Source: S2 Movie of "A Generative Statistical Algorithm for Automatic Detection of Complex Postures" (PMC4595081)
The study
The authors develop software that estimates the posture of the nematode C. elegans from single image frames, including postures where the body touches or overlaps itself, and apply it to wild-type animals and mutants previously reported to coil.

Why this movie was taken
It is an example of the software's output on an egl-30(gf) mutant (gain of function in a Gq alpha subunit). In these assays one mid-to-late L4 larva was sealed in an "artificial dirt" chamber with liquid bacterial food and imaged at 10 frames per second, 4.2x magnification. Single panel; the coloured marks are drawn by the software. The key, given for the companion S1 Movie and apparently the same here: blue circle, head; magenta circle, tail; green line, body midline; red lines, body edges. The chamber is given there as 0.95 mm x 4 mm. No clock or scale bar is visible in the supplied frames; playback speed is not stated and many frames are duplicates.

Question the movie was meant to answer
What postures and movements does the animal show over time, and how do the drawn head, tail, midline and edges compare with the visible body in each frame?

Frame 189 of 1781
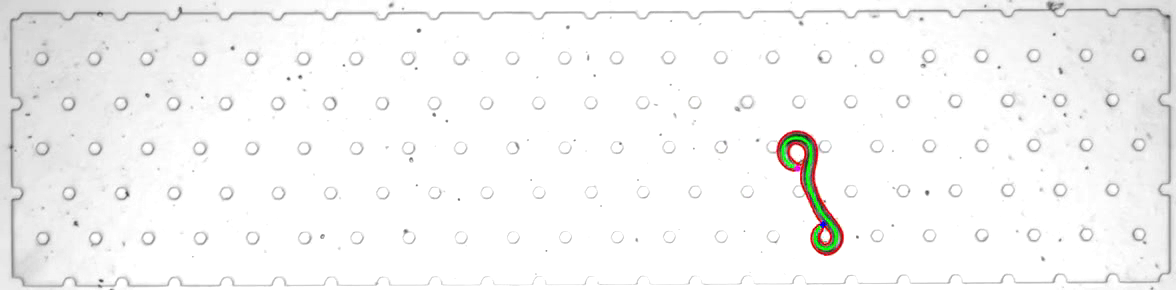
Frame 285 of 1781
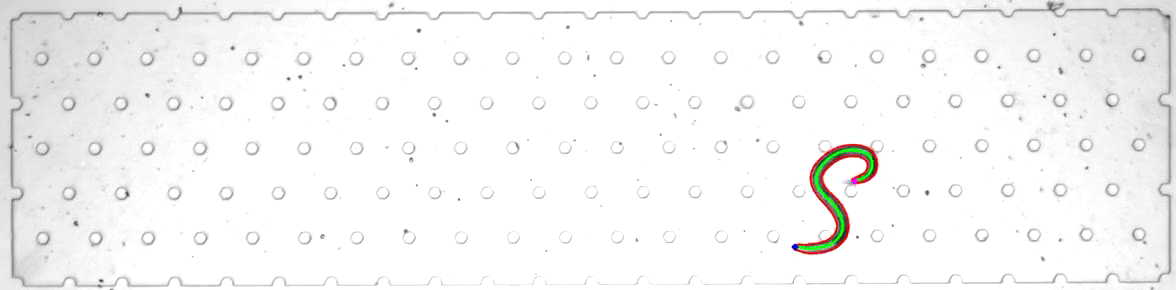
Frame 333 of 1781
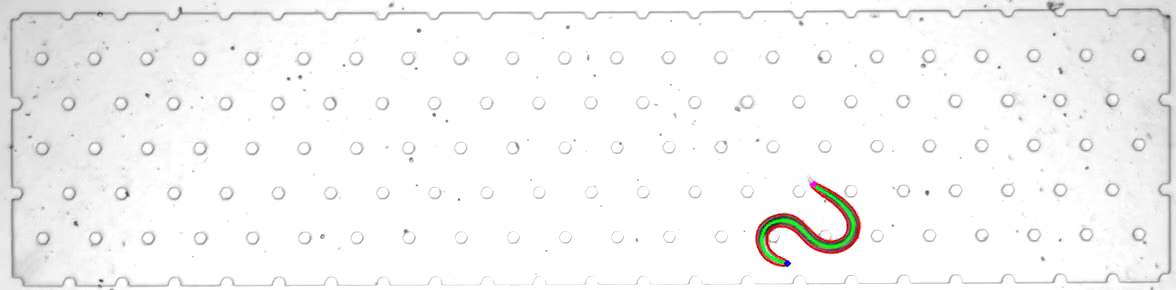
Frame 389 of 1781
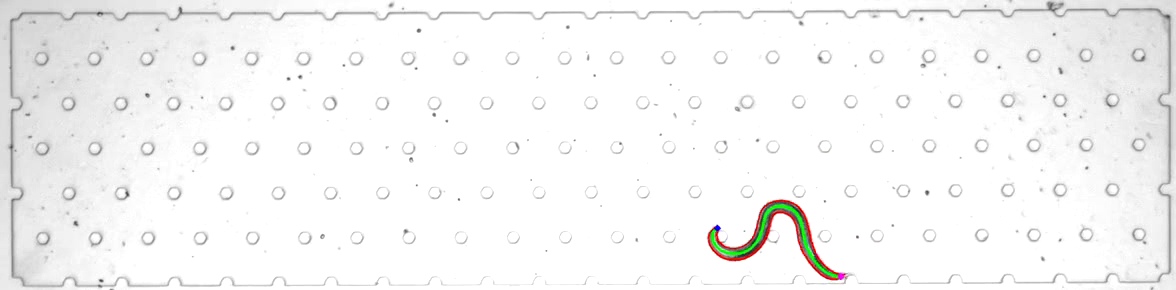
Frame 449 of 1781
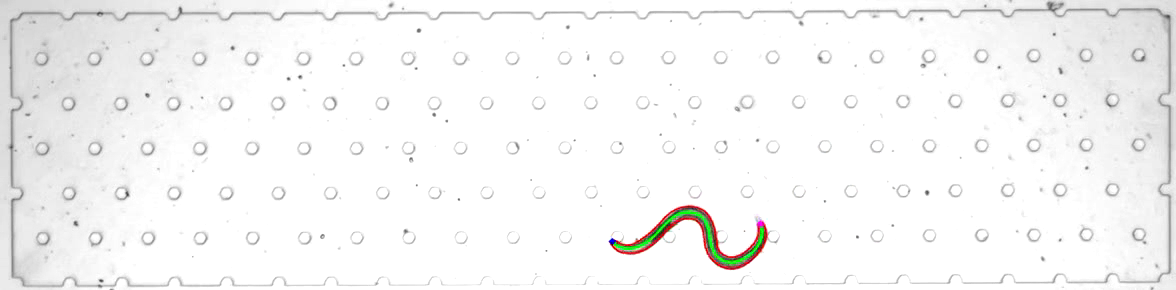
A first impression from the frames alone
Head and tail can coil at the same time on the same side or on opposite sides, with a nearly straight trunk between them in some cases. At 189-204 deep loops at both ends appear to turn to the same side, joined by a shallow trunk. At 763 the two end loops turn opposite ways around an almost straight trunk, and at 1526 a tail ring coexists with an opposite anterior spiral. At 560 the trunk is nearly straight while both ends hook. A single travelling wave of fixed wavelength would link the phase of the two ends more tightly. Other work indicates that head and more posterior motor circuits can generate rhythms separately. Gq gain of function may strengthen both generators until they run with weak coupling around direction switches. Passing through an ordinary wave reversal could give similar snapshots.

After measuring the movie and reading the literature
One bending wave explains most two-ended coils
This mutant worm does curl its head and tail at once, to the same or opposite sides, but in 43 of the 46 such episodes that could be tested both halves of the body moved as parts of one bending wave, so loosely coupled head and tail rhythms are not needed for most of them.

Two tests that the biological idea needs could not be run: there is no wild-type movie and none with Gq activation confined to particular motor neurons. What follows describes one animal.

The postures are real. At frame 190 both ends curl to the same side around a slightly counter-bent trunk; at 763 they curl to opposite sides around an almost straight trunk; at 1525 they oppose again, but the trunk is strongly bent. Both ends are strongly bent in 183 of 576 traced frames: 53 same side, 130 opposite. The software exchanges head and tail at frame 190 and then corrects itself, and several posture jumps show that the record is not fully continuous.

If head and tail ran on weakly coupled rhythms, bending waves should often travel in different directions in the two halves. They seldom do. Directions disagree in 18 of 473 clear frames, or 7 of 433 away from posture jumps, against 36-63% when one half is shifted in time. Only six curvature nodes appear or vanish inside the body, against 15-26 in a deliberately decoupled version of the same data, so the test can detect decoupling. By episode, 43 of 46 testable double bends show no opposing directions: 15 of 15 same-side and 28 of 31 opposite-side.

Both forms arise because wavelength varies. Short waves put about three half-waves on the body, so the ends bend alike; longer ones put about two, so they oppose. Geometry partly forces this, and 20 frames break the rule. Frames 190-205 and 1525 sit where a backward wave becomes a forward one, although double bends as a whole are only weakly concentrated at such turns.

Some measurements go the other way. Three opposite-side episodes do show opposing directions, and one, 751-772, contains the first reader's frame 763: the tail loop stays put while the front half changes direction twice. Another begins at a posture jump. At a lower threshold disagreement rises to 36 of 530 frames. Brief pinning of an end loop therefore remains possible, by contact, pillars or a real loss of coupling.

The source paper already shows loops at both ends in egl-30(gf), separates same-side 'spools' from figure-8 coils, and reports that waves can propagate through coils that follow direction switches. Durable head-tail decoupling is known after neck inhibition or neuron ablation. The finding is ordinary and largely in print; the role of Gq is untested here.

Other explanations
Weakly coupled head and tail generators throughout: about 3%; 43 of 46 testable runs show no opposing directions.
Mostly one wave, with brief local decoupling or pinning of an end loop: about 10%. For: 3 of 31 testable opposite-side runs, including 751-772 at frame 763. Against: brief, one starts at a posture jump, and slow stalled motion makes direction uncertain. Self-contact or pillars could pin a loop; not tested.
Wave of fixed wavelength: rejected; fitted wavelength runs from 0.57 to 3.0 body lengths (5-95%; long values are poorly constrained), median 0.81 in reverse and 1.07 forward.
Chance overlap of unrelated end bends: not supported; same-side fraction 0.29 against 0.40-0.64 (5-95%) in shifted data. The number of double-bend frames (183) is NOT above chance (183-213).
Tracking artefact: explains the label swap at 190 and odd frames such as 775, not the visible postures.

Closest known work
Nearest: PMC4595081 (source, opened): same mutant, same double-ended postures, same- and opposite-sign classes, switch-linked coils. Left as new: only the head-tail wave-direction measurement on this one movie, which supports the paper's own view.
PMC5030097 (passages read): coils as body-wave phase plus a head-curvature pulse, with the wave progressing during the turn; not this mutant and not double-ended.
PMC5780042 (passages read): true head/tail decoupling (two-frequency undulation) after neck inhibition or uneven viscosity. I looked for opposing directions and phase slips, but could not measure frequencies.
PMC5780044 (passages read): antagonistic or independent head and tail bends after neuron ablation; only brief possible parallels here (3 runs).
PMC6150489 (abstract only): RHO-1 activation in cholinergic motor neurons gives loopy locomotion.

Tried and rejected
Automatic head/tail continuity correction wrongly flipped 964-1342 after a posture jump; replaced by four viewed or isolated single-frame swaps.
Front-to-rear lag correlation (forward +0.70 and -0.84 at different lags; reverse +0.58) rests on 47-165 frames and was not used.
Enrichment at switches is weak: within 30 frames of reverse-to-forward, same 28%, opposite 25%, all 17%; of forward-to-reverse, same 34%, opposite 5%, all 14%. By an earlier measure, median distance of opposite-side frames to a switch equals that of all frames (33). So 'double coils happen at switches' is not claimed in general.
True time is uncertain, so no frequencies or coherence are given.
My first report said 8 of 107 opposite-side frames disagreed; the right figure is 8 of 99.

